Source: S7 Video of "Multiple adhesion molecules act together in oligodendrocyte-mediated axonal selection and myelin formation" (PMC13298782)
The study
The authors use larval zebrafish to test what three myelin-associated adhesion molecules, Mag and Cadm4 (internode) and Contactin1b (paranode), do in oligodendrocytes of the spinal cord. They compare wild type with fish lacking these molecules in different combinations, using confocal imaging in living, anaesthetised larvae.

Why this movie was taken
It is one of a set following single oligodendrocytes in each genotype. This one shows a cntn1b-/- mag-/- double knockout, as labelled in the frames. A myrf:EGFP-CAAX plasmid sparsely labels oligodendrocyte-lineage cells with membrane-targeted EGFP, shown in white on black; axons are not deliberately labelled. Cells chosen for filming were pre-myelinating oligodendrocytes with branched processes. Single panel; confocal z-stacks (0.5 µm steps) displayed as a projection. One stack every 15 min for 13 h, at about 2.5-3.5 days post fertilization, 28.5 °C; the printed clock runs from 00:00 to 13:00 hrs. Scale bar 10 µm.

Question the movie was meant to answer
What happens to the labelled oligodendrocyte, its cell body and its processes, over these 13 h in the double mutant?

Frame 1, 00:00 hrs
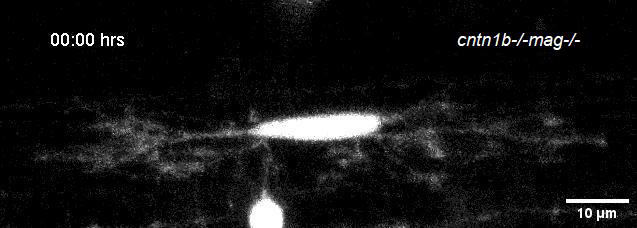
This oligodendrocyte is at the choosing stage: it has committed to its lineage but has not yet built myelin. Such a cell normally extends many fine processes that sample axons, withdraws most of them, and wraps the rest into sheaths within a window of a few hours. Adhesion molecules are thought to help hold membrane to axon, with Mag along the internode and Contactin1b at the paranodal edges where the sheath ends. This fish lacks both, though Cadm4 should remain, so the movie probes whether the cell can still turn exploratory contacts into stable sheaths, keep its body in place and survive.

At the start the cell looks intact. Its spindle-shaped soma, about 20 µm long, lies along the axis of the process field, probably parallel to unlabelled axons. Faint, branched processes reach some 35 µm from both ends, ending in wispy tufts, and myrf-driven membrane EGFP outlines no smooth, parallel-sided tubes that would mark sheaths. The soma is saturated, so its internal state cannot be read. A second, rounder labelled body lies nearby, with a thin process running toward the first soma; whether it is a separate lineage cell, and whether the two touch, cannot be settled from a projection.

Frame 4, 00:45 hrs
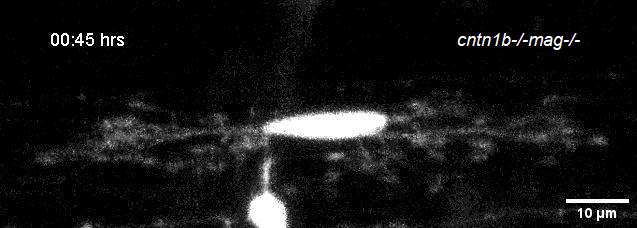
The oligodendrocyte is still exploring: it rearranges its fine processes within its territory without yet committing any of them to a sheath. The small membrane tufts around the soma change shape and position at almost every 15-min step, while the whole arbor keeps nearly the same reach at both ends. This fits rapid, probably actin-driven extension and withdrawal, with axons sampled and mostly let go. One far tip stays in nearly the same place throughout, perhaps a longer-lasting contact. So losing Mag and Contactin1b has not stopped this cell from extending and remodelling processes, and no smooth, parallel-sided tubes have appeared. Its soma keeps its spindle shape and shifts by only about 1 µm, too little to call migration.

The neighbouring round body now tapers into a brighter, better defined process pointing at the soma. The process therefore probably belongs to that body, which favours a separate lineage cell, though contact remains unproven.

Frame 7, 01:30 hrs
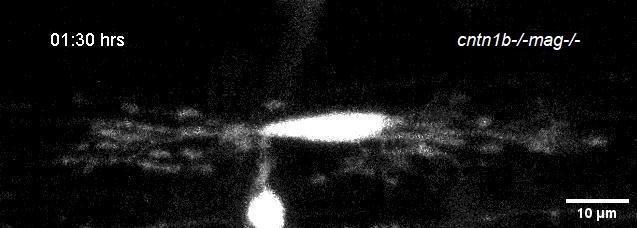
The oligodendrocyte is still sampling rather than committing. Its processes keep turning over from one 15-min stack to the next: membrane tufts beneath the soma thin out after 01:00, and the furthest tip on the tapered side of the soma is pulled back by roughly 3 µm, mostly near the end of the interval. The opposite far tip holds its place, now for at least 45 min more, which strengthens the idea of a longer-lived contact, perhaps on an axon.

On the side that pulled back, membrane now lies in several short streaks along the axis of the arbor. These could be processes aligning with axons, or the first wraps, but they are faint, only a few micrometres long and have not yet persisted, so they do not count as sheaths. The soma stays put and intact.

The neighbour's process looks broader and fainter, and reaches the soma's tip in projection. Overlap in depth could produce this, so contact remains unproven.

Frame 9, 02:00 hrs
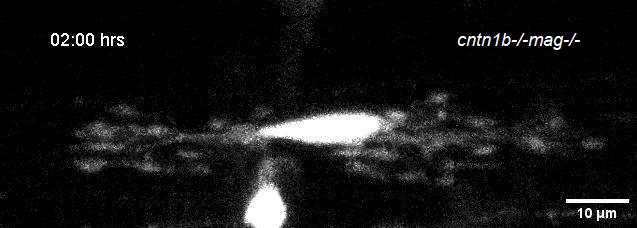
The oligodendrocyte is still exploring, but its membrane is becoming more ordered. On the tapered side, short streaks keep to two or three parallel tracks across all three stacks, while the pieces along each track shift and break. By 02:00 similar short streaks lie beneath the blunt end of the soma, where membrane had been diffuse. Processes are probably following axons, with contacts made and lost along them. The streaks remain beaded and discontinuous, so they could be early wraps but do not yet qualify as sheaths.

The tapered-side tips draw in by another 2-3 µm, mostly by 01:45, so the arbor is trimming that edge. The opposite far tip holds, now for about 2 h in all. Long-lasting contact therefore seems possible without Mag or Contactin1b, perhaps helped by Cadm4. The soma stays intact and in place.

The neighbour's process now fades short of the soma, which weakens the case for a stable contact between the cells.

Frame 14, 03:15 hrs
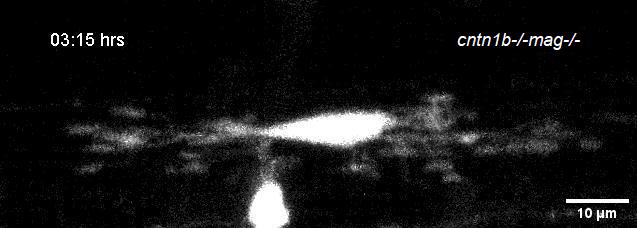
The oligodendrocyte is still remodelling contacts, and the order it gained by 02:00 has not matured into sheaths. Beneath the soma, the short streaks break up over successive stacks, leaving only a few patches by 03:15, so most were probably passing contacts rather than early wraps. Beyond the blunt end, membrane gathers from 02:45 into a short streak along the arbor's axis. By 03:00-03:15 a faint band about 5 µm long runs across the axis to join it, as if a branch had reached an axon and begun spreading along it. Overlapping processes could look the same.

On the tapered side, the tips regain about 1 µm and then hold, although streaks behind them thin out. The opposite far tip persists, now for over 3 h, without lengthening into a sheath. Past it, a very faint straight segment is appearing at the edge of the view; it may belong to another cell. The soma stays intact and slides about 1.5 µm toward its blunt end, too little to call migration.

The neighbour's process again spans the gap to the soma at 02:45-03:15, and a curved membrane flap spreads from its base, so the neighbour is exploring too. Contact between the cells is still unproven.

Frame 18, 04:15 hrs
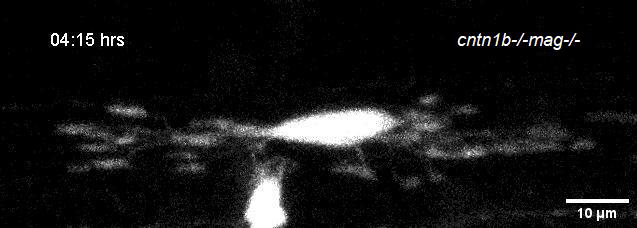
The oligodendrocyte is consolidating some of its contacts: membrane that was diffuse is gathering into streaks parallel to the arbor's axis, probably along axons. Beyond the blunt end, scattered patches give way from 03:45 to a nearly continuous track, which by 04:15 runs about 25 µm to the long-lived far tip and is brightest nearest the soma. It is this cell's best candidate yet for early wrapping, though a thin process following an axon, or aligned segments overlapping in projection, could look the same. The cross-axis band narrows to a thin strand that is still visible at 04:00 and barely so at 04:15, while the streak it feeds shrinks to about 2 µm, so this branch is probably being withdrawn.

Beneath the soma, a thin stalk leads to a short streak, as expected of a branch feeding an axonal contact. Tapered-side streaks sharpen on several parallel tracks. Past the far tip, the straight segment at the edge of the view brightens and already has an even width; no link to this cell is visible, so its owner is unknown.

The neighbour's membrane flap curls at 03:30-04:00 around a dark space about 4 µm wide, as if briefly cupping an unlabelled structure. Alignment thus proceeds without Mag and Contactin1b, but sheath stability is untested. The soma stays intact and in place.

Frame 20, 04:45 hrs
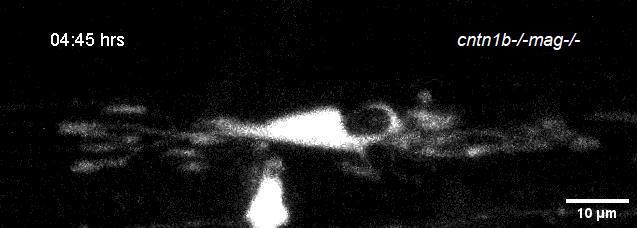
The oligodendrocyte's cell body is changing abruptly: a large, round compartment that excludes EGFP-CAAX opens at its blunt end and grows. It is absent at 04:15, about 5 µm across at 04:30, and about 7-8 µm long by 04:45, with a thin membrane rim on its outer side. The soma's outer end barely moves while the bright cytoplasm is confined to a wedge. The space could be a fluid-filled vacuole swelling inside the cell, or an indentation in which the soma cups an unlabelled neighbouring cell. Its centre is nearly as dark as the surroundings through the projected depth, and its rim is faint on one side, which fits a vacuole sealed by membrane less well, although a thin sheet seen face-on could be too dim to register. A nucleus would also exclude this marker but should not enlarge so fast.

The arbor shows no collapse. Tapered-side streaks keep their parallel tracks and the opposite far tip holds, arguing against cell death so far. Beyond the blunt end, the shrinking contact and its strand are gone, and the candidate early wrap becomes patchier, so its stability is doubtful. One cell cannot show whether losing Mag and Contactin1b causes the soma's change.

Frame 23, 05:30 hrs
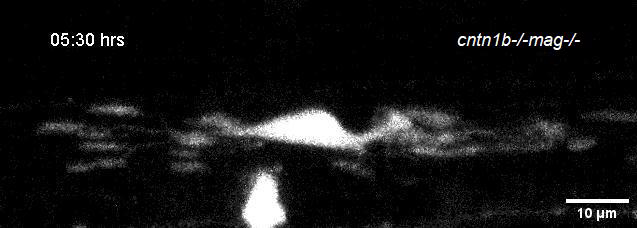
The oligodendrocyte loses its large round compartment about as quickly as it gained it. The space shrinks from about 7-8 µm to roughly 5 µm by 05:15, and no closed rim remains at 05:30. Bright cytoplasm does not refill it: an open notch, as dark as the surroundings, separates the soma's now sloping blunt end from a membrane patch, with a narrow bridge along the base. A membrane cup that briefly enclosed an unlabelled neighbouring cell and then let go would fit. So would a vacuole that emptied or opened to the outside. A nucleus is now unlikely.

The cell shows no sign of dying: its soma stays bright and whole, and its processes persist. On the tapered side, parallel streaks remain, and the outer ends of the two uppermost advance about 2-3 µm, well beyond the neighbour's drift of less than 1 µm. These early contacts are probably lengthening along axons. Beyond the blunt end, a thin lower track becomes more continuous, while the far tip holds. These contacts thus outlast the soma's disturbance, although mature sheaths are still absent.

The neighbour has by now lost the process that pointed at the soma, so any contact between the two cells was temporary.

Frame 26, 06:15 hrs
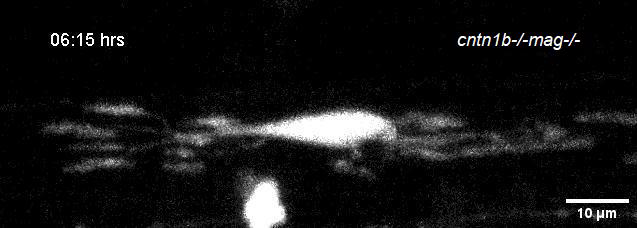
The oligodendrocyte restores its cell body, so the disturbance that began at 04:30 was reversible. The notch stays open at 05:45, becomes shallower by 06:00 and is gone by 06:15, when bright cytoplasm extends through it to a rounded blunt end and the soma is again a spindle about 20 µm long. Such clean recovery fits an unlabelled neighbour, perhaps a rounding or passing cell, that pressed into the soma and left, though an emptied vacuole remains possible. Either way, it did not kill the cell.

The arbor keeps organising. Beyond the blunt end, the lower track becomes nearly continuous to the long-lived far tip, about 30 µm away. On the tapered side, several streaks up to about 10 µm long hold their parallel tracks, now for some 2 h. These are increasingly credible early sheaths, formed without Mag and Contactin1b, but they remain faint and uneven. Beneath the soma, the streak is breaking into beads, so that contact looks less secure.

Past the far tip, the straight segment has brightened into an even band with a sharp inner end, running at least 10 µm out of view. It looks more sheath-like than anything clearly belonging to this cell, but with no visible link it may be another cell's.

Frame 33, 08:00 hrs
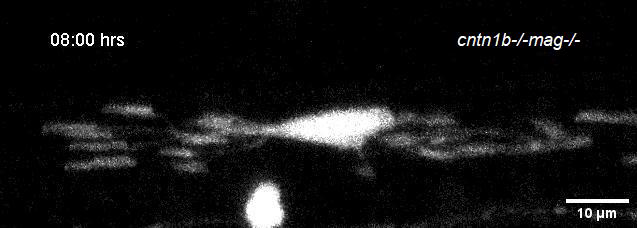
The oligodendrocyte is now holding on to a selected set of contacts, and its arbor looks more like a cell with short early sheaths than an exploring one. On the tapered side, four outer streaks, each about 8-11 µm long, keep their parallel tracks and become more even and blunt-ended, probably membrane spreading around axons. The uppermost is less secure: it is longest, about 9-11 µm, around 06:45, then its outer end draws in by about 2-4 µm while its inner end moves by less than 1 µm, which fits retraction better than sliding of the whole sheath. Beyond the blunt end, the lower track thickens into a nearly continuous band about 27 µm long. Sheaths therefore seem able to form without Mag and Contactin1b, though their lasting stability is untested.

Beneath the soma, the streak shrinks to a patch of about 3 µm on a thin stalk, which fits selective withdrawal. The soma survives, but membrane at the blunt end's lower corner thins from about 07:30, leaving a wedge; its saturated core is also smaller than before. The even segment past the far tip keeps brightening, and the end of a second one shows at the edge of the view; both may belong to another cell.

The neighbour, now without a process, has rounded up.

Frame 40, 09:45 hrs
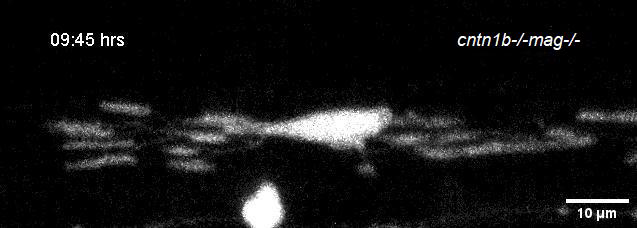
The oligodendrocyte has moved from choosing contacts to maintaining them. Few are gained or lost over these 105 min, a clear slowdown from the early turnover. On the tapered side, all four outer streaks keep their tracks, now for hours, with faint strands running back toward the soma, as expected of early sheaths fed by thin processes. The uppermost, which had been retracting, now only fluctuates by about 1 µm around 8 µm, so it looks more secure. The third reaches about 11-12 µm, and the lowest of the inner streaks extends by 1-2 µm, suggesting modest growth along axons.

Beyond the blunt end, the long lower track persists, and an oblique patch near its far tip settles by about 09:00 into a short streak along the axis, probably another branch aligning with an axon. Beneath the soma, the small patch stays on its stalk, neither spreading nor withdrawn. The soma is intact and in place. Early sheaths can thus persist without Mag and Contactin1b, at least over this period.

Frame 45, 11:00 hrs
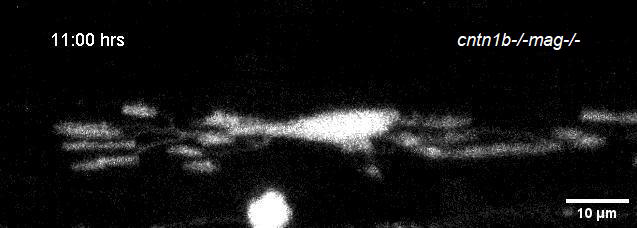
The oligodendrocyte keeps most of its early sheaths but begins to cut back a few, so maintenance is not yet secure everywhere. The uppermost outer streak on the tapered side holds at about 8 µm until 10:30, then shortens to 5-6 µm by 11:00. Its outer end draws in while its inner end stays put, which suggests retraction along the axon rather than sliding of the whole sheath; tilting out of the imaged depth is less likely. My last note called it more secure, which now looks premature. The lowest inner streak also loses about 2 µm, more gradually, reversing its earlier growth.

The other three outer streaks keep their length and tracks, and thin strands leading back toward the soma become clearer. Beyond the blunt end, the long track persists and joins the soma through a more distinct link. The soma is intact; its 1 µm shift matches its neighbour's, so it is drift. Weak paranodal anchoring without Contactin1b could permit such retraction, but young sheaths also retract in wild-type fish.

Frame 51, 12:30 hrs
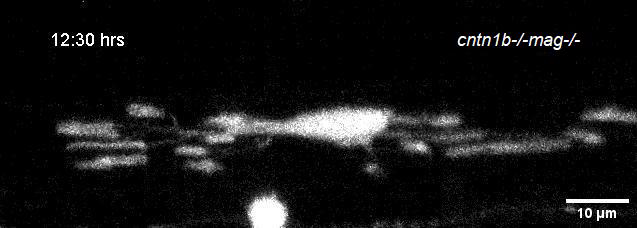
The oligodendrocyte is refining its early sheaths rather than losing them. The uppermost outer streak on the tapered side stays near 6 µm, so its earlier retraction has stopped. The two lowest outer streaks gain about 1 µm at their soma-facing ends, mostly after 11:45, and end more bluntly. This fits slow spreading along axons, although the gain is near the limit of what drift allows.

Beyond the blunt end, the long track separates around 12:00. A compact patch about 4 µm long is left near the soma, and a gap divides it from a smoother segment of about 20 µm. The inner end of that segment may have withdrawn, or two closely apposed early sheaths may now be distinguishable. The single 27 µm band I described was therefore probably composite. Two fainter tracks above it persist.

The soma's lower corner thins, and the small patch beneath it rounds up and brightens while keeping its thin stalk, so this contact is neither spreading nor being withdrawn. The cell remains alive and in place without Mag and Contactin1b.

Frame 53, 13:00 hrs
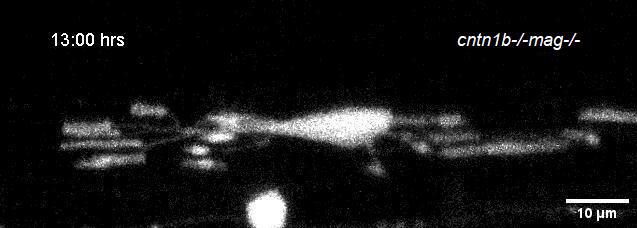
The oligodendrocyte ends the movie alive and in place, still holding most of its early sheaths while remodelling the weaker ones. Among the inner contacts on the tapered side, the middle streak shortens from about 5 to 3.5 µm, mostly by its outer end drawing in, and compacts into a brighter bead. This is probably local retraction along an axon. The four outer streaks persist, changing by no more than about 1 µm, and strands leading back toward the soma remain. Beyond the blunt end, the patch near the soma shrinks and fades while the long segment's inner end edges about 1 µm toward it, so that segment is not retreating. The small patch beneath the soma keeps its stalk.

Over 13 h, this cell went from exploration to short, probably early sheaths without Mag and Contactin1b. In earlier work, larvae lacking both formed fewer sheaths per cell, averaging 9 µm against 17 µm in wild type [PMC6805957], and the 6-13 µm outer segments fit that. In the study's wild-type movie, one sheath's outer end still advances about 6 µm relative to the soma after 08:00, whereas no outer segment here extends outward in that time. Weaker anchoring may limit growth, but one cell per genotype cannot prove it. Remaining Cadm4 may help hold what has formed.

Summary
An oligodendrocyte samples many axons, drops most contacts and spreads membrane along the few it keeps. This cell did so without Mag and Contactin1b. At 00:00 its arbor was diffuse and wispy, and it remodelled at nearly every 15-min step. By 02:00 membrane lay in broken parallel streaks, probably along axons. Many dispersed, but from 04:15 tracks consolidated, and by 08:00 turnover had slowed. At 09:45 several even, blunt-ended segments, probably early sheaths, persisted on both sides of the soma. Refinement followed: the uppermost outer segment, 9-11 µm at its longest near 06:45, shortened to about 8 µm by 08:00 and 6 µm at 11:00, while others held or gained slightly. At 13:00 four outer segments of roughly 6-13 µm remained, plus one of about 20 µm on the opposite side. A separate even segment past the far tip, first faint near 03:00 and bright by 13:00, runs out of view and may be another cell's.

Between 04:30 and 05:30 a round space opened in the soma and was lost, leaving a notch that had closed by 06:15. The soma stayed in place, ending more tapered than it began. Remaining Cadm4 may support these contacts.

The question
The cell survives, its body stays put, and its exploratory processes become short, probably early sheaths. The movie answers this clearly for survival and for the overall change in processes: compare 00:00 and 02:00 with 09:45 and 13:00. In the study's movie of a dying cadm4-/- mag-/- cell, sheaths and then the soma break into fragments from about 11:00; nothing like that happens here. The soma's main event is a reversible deformation (04:30-06:15; its open notch is seen at 05:30). The answer is only partial for myelination, because axons are unlabelled, wrapping cannot be resolved, and filming stops while segments are still being remodelled. The wild-type companion cell follows the same course from wisps to sheaths, but one of its sheaths still advances about 6 µm outward after 08:00, while no outer segment here does. This fits the short sheaths reported for this double mutant, 9 against 17 µm [PMC6805957]. Neither the deformation nor the retractions can be attributed to the mutations from one cell, and young sheaths also retract in wild type.

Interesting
1. The soma may briefly have cupped an unlabelled cell at 04:30-05:30: the space was about as dark as the surroundings through the projected depth. The neighbour also curled membrane around a dark space of about 4 µm at 03:30-04:00. Myelin wraps neuronal cell bodies in this double mutant, and transiently in most wild-type fish at 3 dpf [PMC6805957], so this could be a released mistargeting attempt; a vacuole or passing cell remains possible. Confidence is low. Label neurons and lumenal compartments, image faster in 3D, and count events across genotypes.

2. The soma dims while segments brighten (00:00 versus 13:00): its saturated area falls by about two thirds, whereas the neighbour's does not fall. The wild-type companion soma loses about 30%, so some dimming is not special to the mutant. Membrane may be moving from soma to sheaths. Confidence is moderate for the dimming and low for the cause, since saturation hides the starting level and reporter expression may change. Photoconvert a membrane marker in the soma, and image below saturation.

3. The neighbour loses its soma-directed process between 04:15 and 05:30 and rounds up by about 08:00, with no sheaths visible. It may be a lineage cell that failed to mature, or simply another cell type. Confidence is high for the loss, low for the meaning. Use lineage and death reporters with longer imaging.

